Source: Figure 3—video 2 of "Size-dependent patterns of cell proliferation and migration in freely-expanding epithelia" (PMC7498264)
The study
The authors grow MDCK-II dog kidney epithelial cells, stably expressing the FUCCI cell-cycle marker, as circular monolayers inside silicone stencils on collagen IV-coated dishes for about 18 h. They then remove the stencil so the edge is free and film for about two days, comparing tissues of two starting diameters (1.7 mm, 'small'; 3.4 mm, 'large').

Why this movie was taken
It is the large-tissue example, paired with a small-tissue movie, used to look at how cells move inside the tissue. Left panel: phase contrast of the whole monolayer (4X objective, stitched images). Right panel: computed tracks of individual cells in the same tissue, drawn in greyscale as they build up over time; the grey level is not stated to report any measurement. FUCCI fluorescence is not shown. Phase images were taken every 20 min. The printed clock runs from 720 to 1800 min (12 to 30 h of expansion). Scale bar 1 mm.

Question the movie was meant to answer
How do cells in different parts of a large tissue move during this period, and is their motion organised over large distances?

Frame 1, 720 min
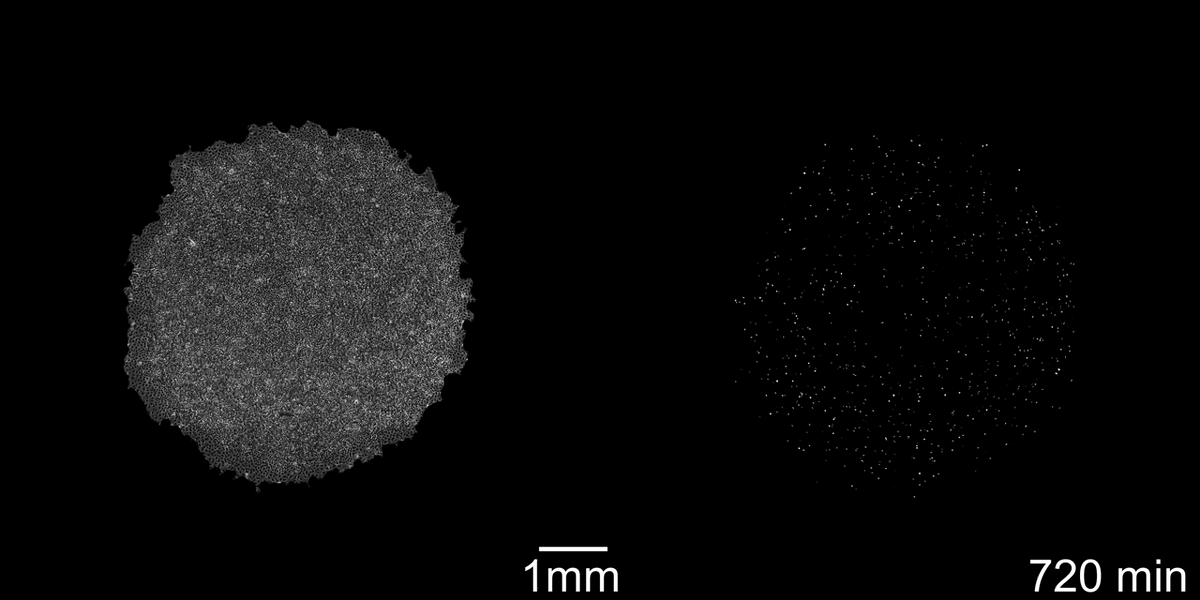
MDCK cells form a cohesive epithelial sheet: E-cadherin junctions join neighbours and couple their actomyosin, while integrins grip the collagen IV beneath. In such sheets, a freed edge lets border cells extend lamellipodia and pull outward. Cells behind them also crawl, using cryptic lamellipodia, and tension through junctions, with signals such as Merlin and ERK waves travelling from leaders to followers [PMC8548211 for ERK], can align their polarity over many cell lengths. Cells held far from an edge usually have no fixed outward cue, so they may jostle locally, drift or swirl together. The experiment asks which of these the cells do at different depths, and over what distance their motion is coordinated.

At 12 h the tissue is already well into expansion and remains one continuous, roughly circular sheet. The printed bar would make it 5.2 mm across, but that bar looks about a fifth too short: the companion large tissue, shown at what appears to be the same magnification, starts at its nominal 3.4 mm and measures about 4.2 mm at this time. So this tissue is probably about 4.2 mm across, and its margin has advanced roughly 0.4 mm per side. The margin is scalloped with small projections around most of the perimeter, so the border is advancing unevenly, probably with leader cells at some tips. The interior is confluent with no obvious large gap. The tracks are still points, sparser in the middle; they mark tracked cells only, so they cannot yet reveal direction, and the sparseness need not mean fewer cells.

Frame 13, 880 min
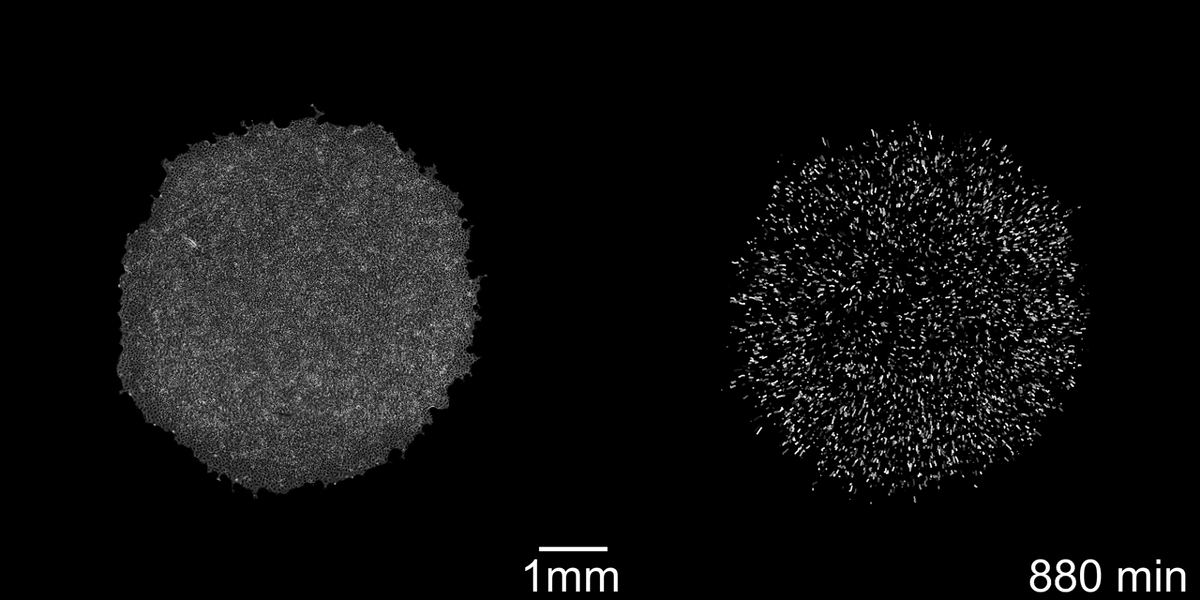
The sheet is now moving outward as a coordinated collective, and the motion reaches deep behind the margin. The margin has advanced by a little under 0.1 mm per side, to about 4.4 mm across (scaled to the seeding diameter), and a slender projection at the top has lengthened to more than 0.2 mm, probably led by a few strongly protrusive cells. The cell tracks have grown from points into short streaks that lie mostly along the radius. Cells near the margin move outward at about 26 µm/h, and those 0.6 to 1.5 mm from the tissue's centre at about 12 to 18 µm/h. This graded flow spans tens of cell widths and stretches the sheet, so cells probably pass direction inward through junctional tension and crawl after their neighbours. The motion alone cannot separate active crawling from being pulled.

Near the centre the tracks are shorter and more mixed, but the cells themselves, seen in phase contrast, already drift slowly counterclockwise (as displayed), at about 9 µm/h around a point slightly off the tissue's middle. The turning is mixed with outward drift, so no closed vortex shows. Where the outward cue is weak, neighbours seem to share a sideways heading instead. Tracks have filled in the middle, so its earlier sparseness probably reflected tracking or display rather than missing cells.

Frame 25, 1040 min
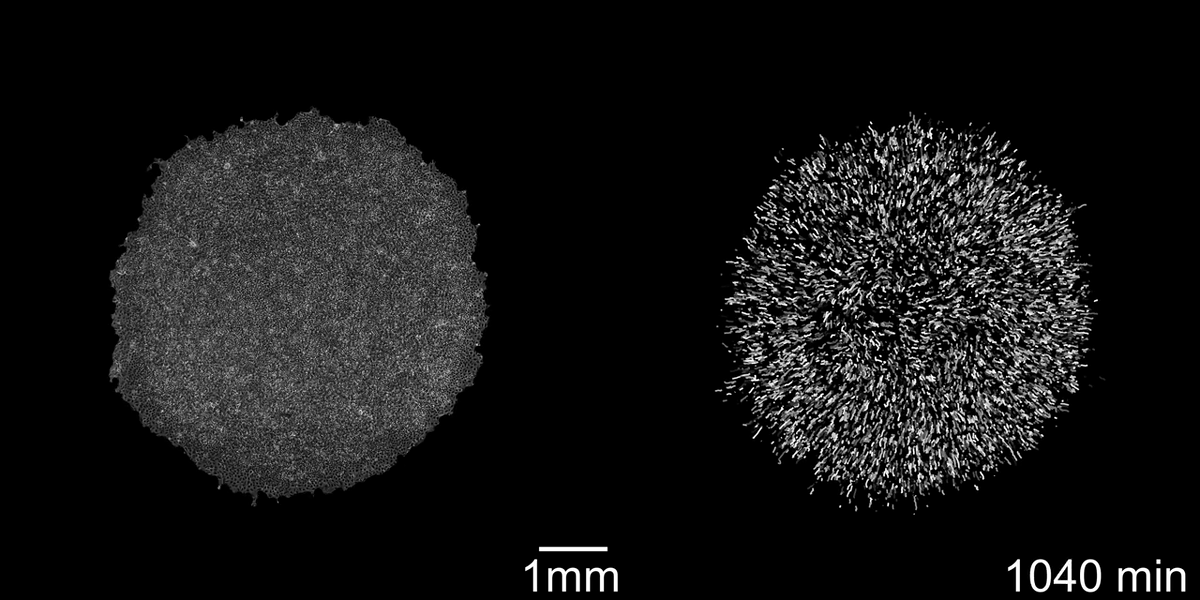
The outer cells have kept their outward direction for hours, so the sheet's radial flow is persistent. Most of their tracks have lengthened along the same lines with little turning, while the margin has advanced by another 0.08 mm or so per side, to a diameter of about 4.5 mm. Outward drift still extends deep inside, at about 11 to 16 µm/h between 0.6 and 1.5 mm from the centre. This steadiness fits front-rear polarity stabilised by junctional pulling from neighbours, though expansion of the crowded interior could also push cells outward. The slender projection at the top has shortened and nearly merged with the margin as neighbouring edge cells came forward, so persistent leadership there now seems less likely.

Within roughly 0.7 mm of the turning centre, cells continue to drift counterclockwise together, slightly faster than before at about 11 µm/h, around nearly the same off-centre point. The turning is stronger on one side than the other and is combined with outward drift, so the tracks appear as short arcs and mixed patches rather than a closed vortex. Probably these cells align with one another through their junctions without a strong edge-derived cue. The rising track density is partly accumulation, and is not evidence of proliferation.

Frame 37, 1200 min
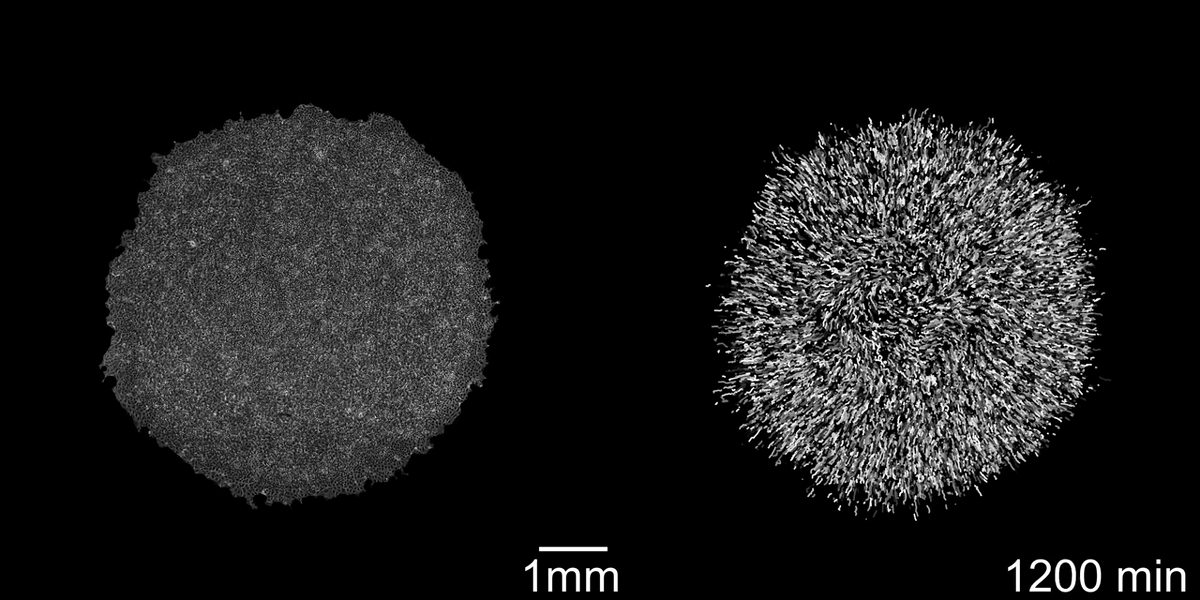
The central swirl is strengthening. Neighbouring cells' tracks have lengthened into nested arcs around a point near the tissue's middle, and the cells in phase contrast turn counterclockwise (as displayed) at about 13 µm/h, up from about 9 µm/h in the first hours. The turning reaches roughly 0.7 to 0.9 mm from its centre and has stayed at nearly the same place, so the clearer arcs reflect both real speeding up and the accumulation of older tracks. Some cells still cross the arcs, and at this speed none could complete a circuit. Probably, cells far from an edge align their front-rear polarity with their neighbours through E-cadherin junctions and persistent crawling, so that local drift grows into shared turning. In unconfined MDCK sheets velocities are typically correlated over about 200 µm [PMC5990758], so this swirl is unusually large.

The outer cells keep migrating radially, and the margin advances slightly more slowly than at first, another 0.07 mm or so per side, to about 4.7 mm across. Cells between the two zones still drift outward at about 12 to 15 µm/h. Central turning and outward spreading therefore coexist in one sheet, with flow bending gradually between them rather than at a sharp boundary.

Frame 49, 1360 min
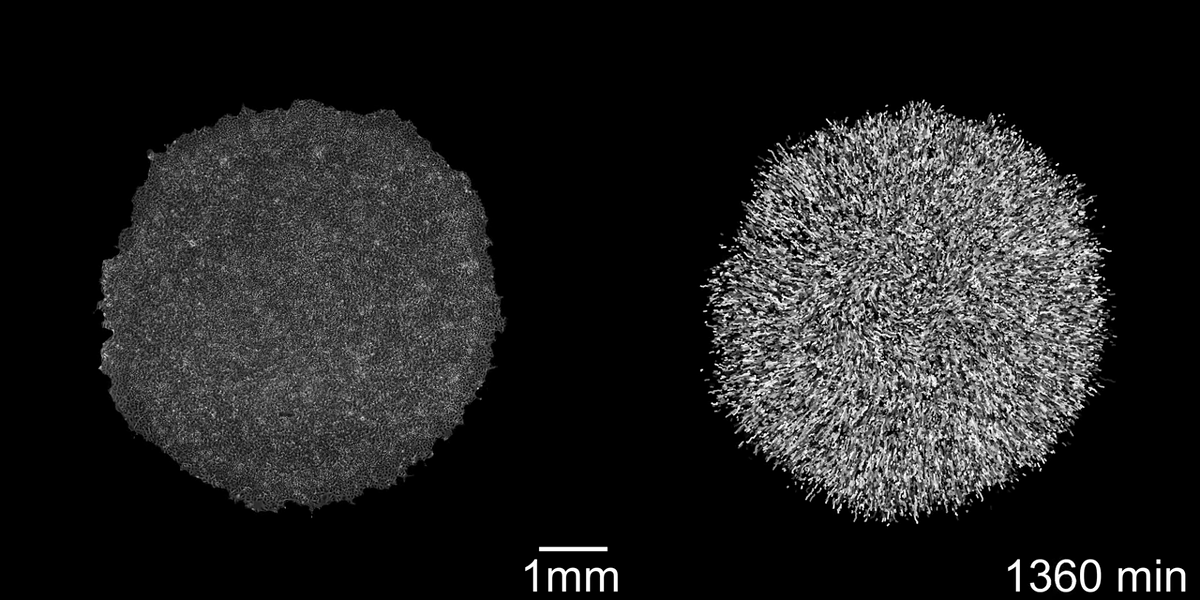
The central swirl is now at its most vigorous, while the outward drift of the interior begins to fade. Cells within about 0.7 mm of the turning centre keep circling counterclockwise at about 14 µm/h around the same off-centre point, strongest on one side. Between 0.6 and 1.5 mm from the tissue's centre, outward motion has slowed to about 9 to 11 µm/h, while cells near the margin hold their pace. A likely cause is crowding: proliferating MDCK sheets slow as density rises [PMC5990758], though density is not measured here. A weakening pull from an edge that is now farther away would look similar.

The arcs in the tracks look fragmented from about 1280 min, but this does not mean the swirl is breaking up. Many short new tracks are drawn over the older ones across the whole sheet, margin included, while the older tracks are not erased, so the pattern is masked. The burst of new tracks is probably a tracking or display effect and does not show proliferation.

The sheet is still spreading without loss of cohesion: the margin has advanced about 0.07 mm per side, to about 4.8 mm across, and the interior shows no large tear. Outer cells keep a mainly radial heading in their newer tracks, so outward polarity is probably being renewed by the free edge and junctional coupling.

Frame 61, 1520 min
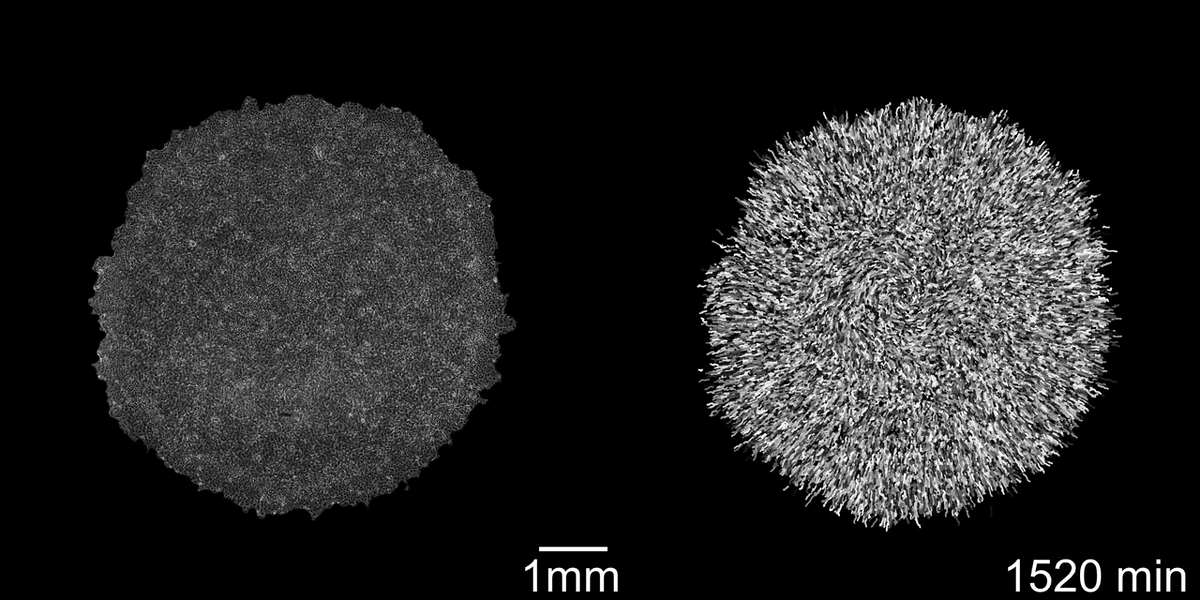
The interior is separating into a turning core and a quiet ring. Central cells still circle together counterclockwise at about 12 µm/h, only slightly slower than before, around nearly the same point near the tissue's middle. The newer tracks lengthen into nested arcs again, clear by about 1440 to 1460 min, matching the cells' own motion. Around this core, between about 0.8 and 1.5 mm from the tissue's centre, outward motion has dropped steeply, to about 2 to 5 µm/h from about 10 µm/h in the preceding hours.

The arcs still seem to open outward into the radial tracks as a loose spiral, but that picture is partly a record of earlier motion, since old tracks stay on display; the cells in between now move little. Probably the intermediate cells have become too crowded to advance, or the edge-derived cue no longer reaches them, while junctional coupling and persistent crawling sustain the shared turning within the core. The movie does not measure density, so crowding remains a guess.

The outer cells have again kept nearly straight radial paths, and the margin has advanced about 0.07 mm per side, to roughly 5.0 mm across. Steady spreading is therefore being carried increasingly by the outer zone, while rotation continues in the middle.

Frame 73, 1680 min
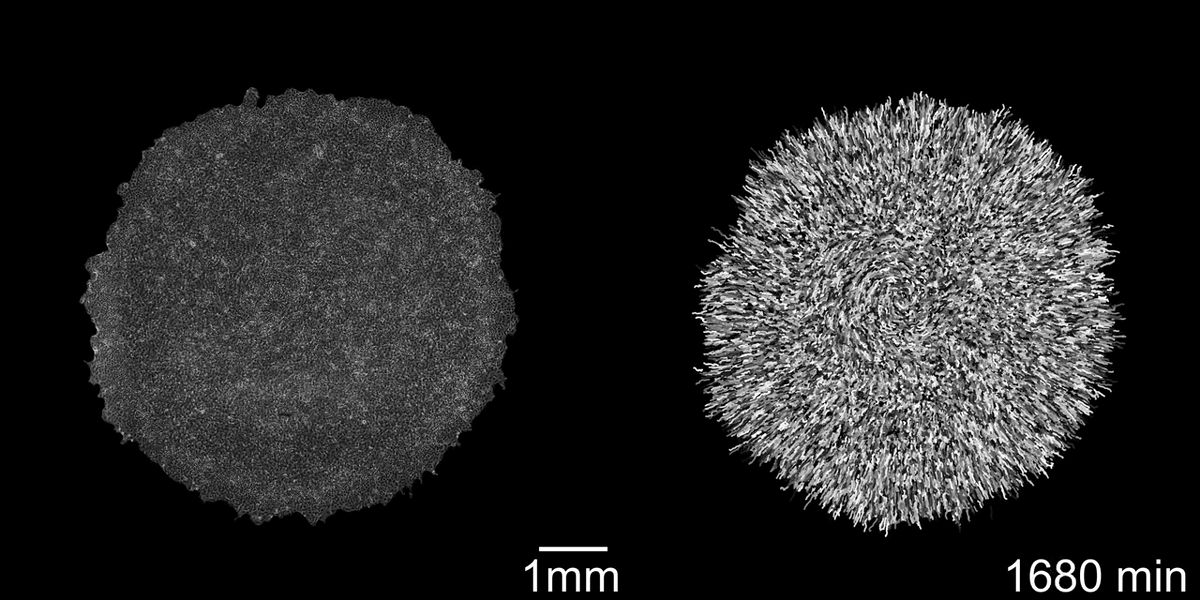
The central swirl persists but is losing speed, and the ring around it has nearly stopped. The core cells keep turning counterclockwise around a centre that has hardly moved and sits about 0.25 mm off the middle of the tissue, but their speed has slipped to about 10 µm/h and the faster turning is shrinking toward the centre. Between about 0.6 and 1.5 mm from the tissue's middle, net outward motion is now only about 0 to 3 µm/h. The nested arcs in the tracks look clearer than before because old tracks accumulate, so their clarity should not be read as stronger rotation. The pattern has held its place throughout, so it is a lasting collective state rather than chance alignment: each cell probably crawls persistently while junctional forces steer it along with its neighbours. Its slowing, together with the quiet ring, fits an interior becoming crowded and less motile, though density is not measured here. The turning is stronger on one side, so it is not perfectly symmetric.

Outer cells have extended their nearly straight radial tracks at little-changed speed, and the margin has gained about 0.08 mm per side, close to 0.5 µm/min, to roughly 5.1 mm across. A small bump at the top margin has grown into a short, broad finger standing about 0.15 mm ahead of its neighbours, probably pulled by locally strong protrusive cells. The sheet remains continuous, so interior quieting is not visibly holding back the edge.

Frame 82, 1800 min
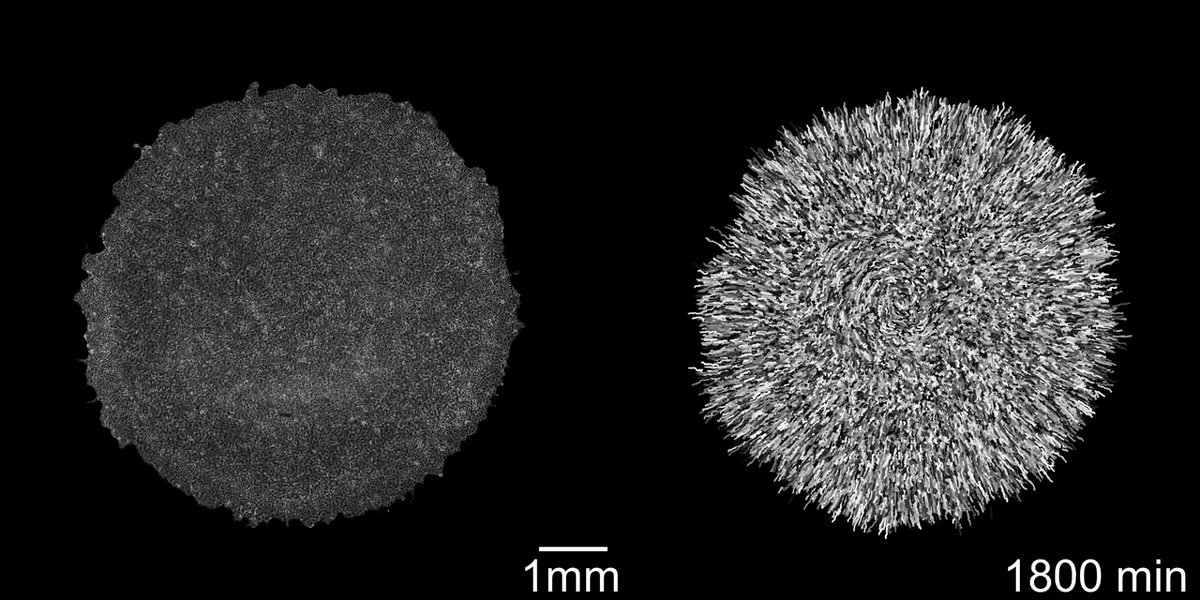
The sheet ends the movie with outward migration concentrated in its outer zone and a weakening swirl at its centre. The core cells still turn counterclockwise around the same slightly off-centre point, but at only about 7 µm/h, roughly half their fastest pace, and the ring around them hardly moves. The nested arcs remain plain because they preserve hours of earlier motion. No cell completes a circuit, so this is slow, partial turning rather than free spinning. Shared turning over more than a millimetre spans far more cells than immediate neighbours, so alignment is probably relayed from cell to cell through junctions. MDCK cells confined to small circles also rotate collectively, with only transient vortices in larger ones [PMC9943890]; here, distance from the edge may play a similar role to confinement. The decline could reflect crowding and contact inhibition, but this movie does not report either.

Outer cells, within roughly a millimetre of the margin, have again extended their mainly radial tracks, and the margin has gained about 0.06 mm per side, to about 5.2 mm across. The short finger at the top has kept its lead, advancing at about the same pace as the margin beside it. Spreading is therefore mainly a sheet-wide advance, in which a local leader can stay ahead without breaking away.

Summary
MDCK cells form a cohesive sheet that spreads by coupling crawling on collagen IV to junctional force transmission (known from other work). From 720 to 1800 min the sheet widened steadily without visible tearing, from about 4.2 to 5.2 mm, roughly 0.47 µm/min (28 µm/h) per side and slightly faster at first. These sizes are scaled to the companion large tissue that starts at 3.4 mm; the printed bar, which looks about a fifth too short, would give 5.2 to 6.5 mm. At first, outward motion reached deep into the interior, graded from about 26 µm/h near the margin to 12–18 µm/h between 0.6 and 1.5 mm from the centre. A slow counterclockwise turning of the central cells (as displayed) was already present by 880 min, strengthened to about 14 µm/h between 1200 and 1360 min, then fell to about 7 µm/h by 1800 min. From about 1200 min outward drift in the interior faded, and by 1520 min a nearly still ring lay between the swirl and the moving outer zone. The arcs looked fragmented at 1360 min because new tracks were drawn over old ones, and plainest at the end because tracks accumulate; neither tells how strong the swirl was at that moment. Probably the free edge polarises outer cells, central cells align with their neighbours, and crowding gradually quiets the interior. Whether outer cells actively crawl, are pulled, or are partly pushed from within remains unresolved.

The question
Yes, for this one tissue: motion is organised over large distances, but the organisation changes with time. Outer cells migrate outward along nearly straight radial paths around the whole perimeter throughout (1040, 1520 and 1800 min). Central cells turn together counterclockwise within about 0.7–0.9 mm of a fixed point about 0.25 mm off the tissue's middle (880 to 1800 min, fastest at 1200–1360 min). Intermediate cells first flow outward and link the two zones (880 to 1200 min), then nearly stop (1520 to 1800 min), leaving outward migration mainly to the outer millimetre. No cell completes a circuit, and turning may have begun before the movie. A single large tissue cannot show that size causes the swirl; the companion small tissue also swirls, in the opposite, clockwise sense, so neither large size nor one handedness is required.

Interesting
1. The turning centre stays nearly fixed, off the tissue's middle, with one side stronger, and the swirl is far wider than the roughly 200 µm over which velocities are usually correlated in MDCK sheets [PMC5990758]. A local difference in density or adhesion might anchor it. The position is fairly certain; the cause is a guess. Test: map velocity, density and traction across replicate tissues, and lower E-cadherin or α-catenin to see whether the swirl shrinks.

2. The interior goes quiet while the edge keeps its pace, so edge advance does not need continued outward flow from deep inside. The slowing is clear; crowding is a likely but unmeasured cause, since proliferating MDCK sheets slow as they become dense [PMC5990758]. In the companion FUCCI movie of a large tissue, G1 cells come to dominate the interior over the same hours, which fits contact inhibition. Test: measure density and speed by radius in the same tissue, and block division to see whether interior flow and turning persist.

3. Edge projections have different fates: a slender one was absorbed by 1040 min, while a broader finger that grew by 1680 min still held its lead at 1800 min. Perhaps a broad base of cohesive followers lets a leader persist. This is a guess from two examples. Test: follow edge cells at higher magnification and ablate leaders.

4. The covered area grew about 1.5-fold without visible gaps, so cells must divide, flatten or both. The expansion is clear; the contributions are unknown. Test: combine nuclear counts, cell area and height with the existing FUCCI signal by region.

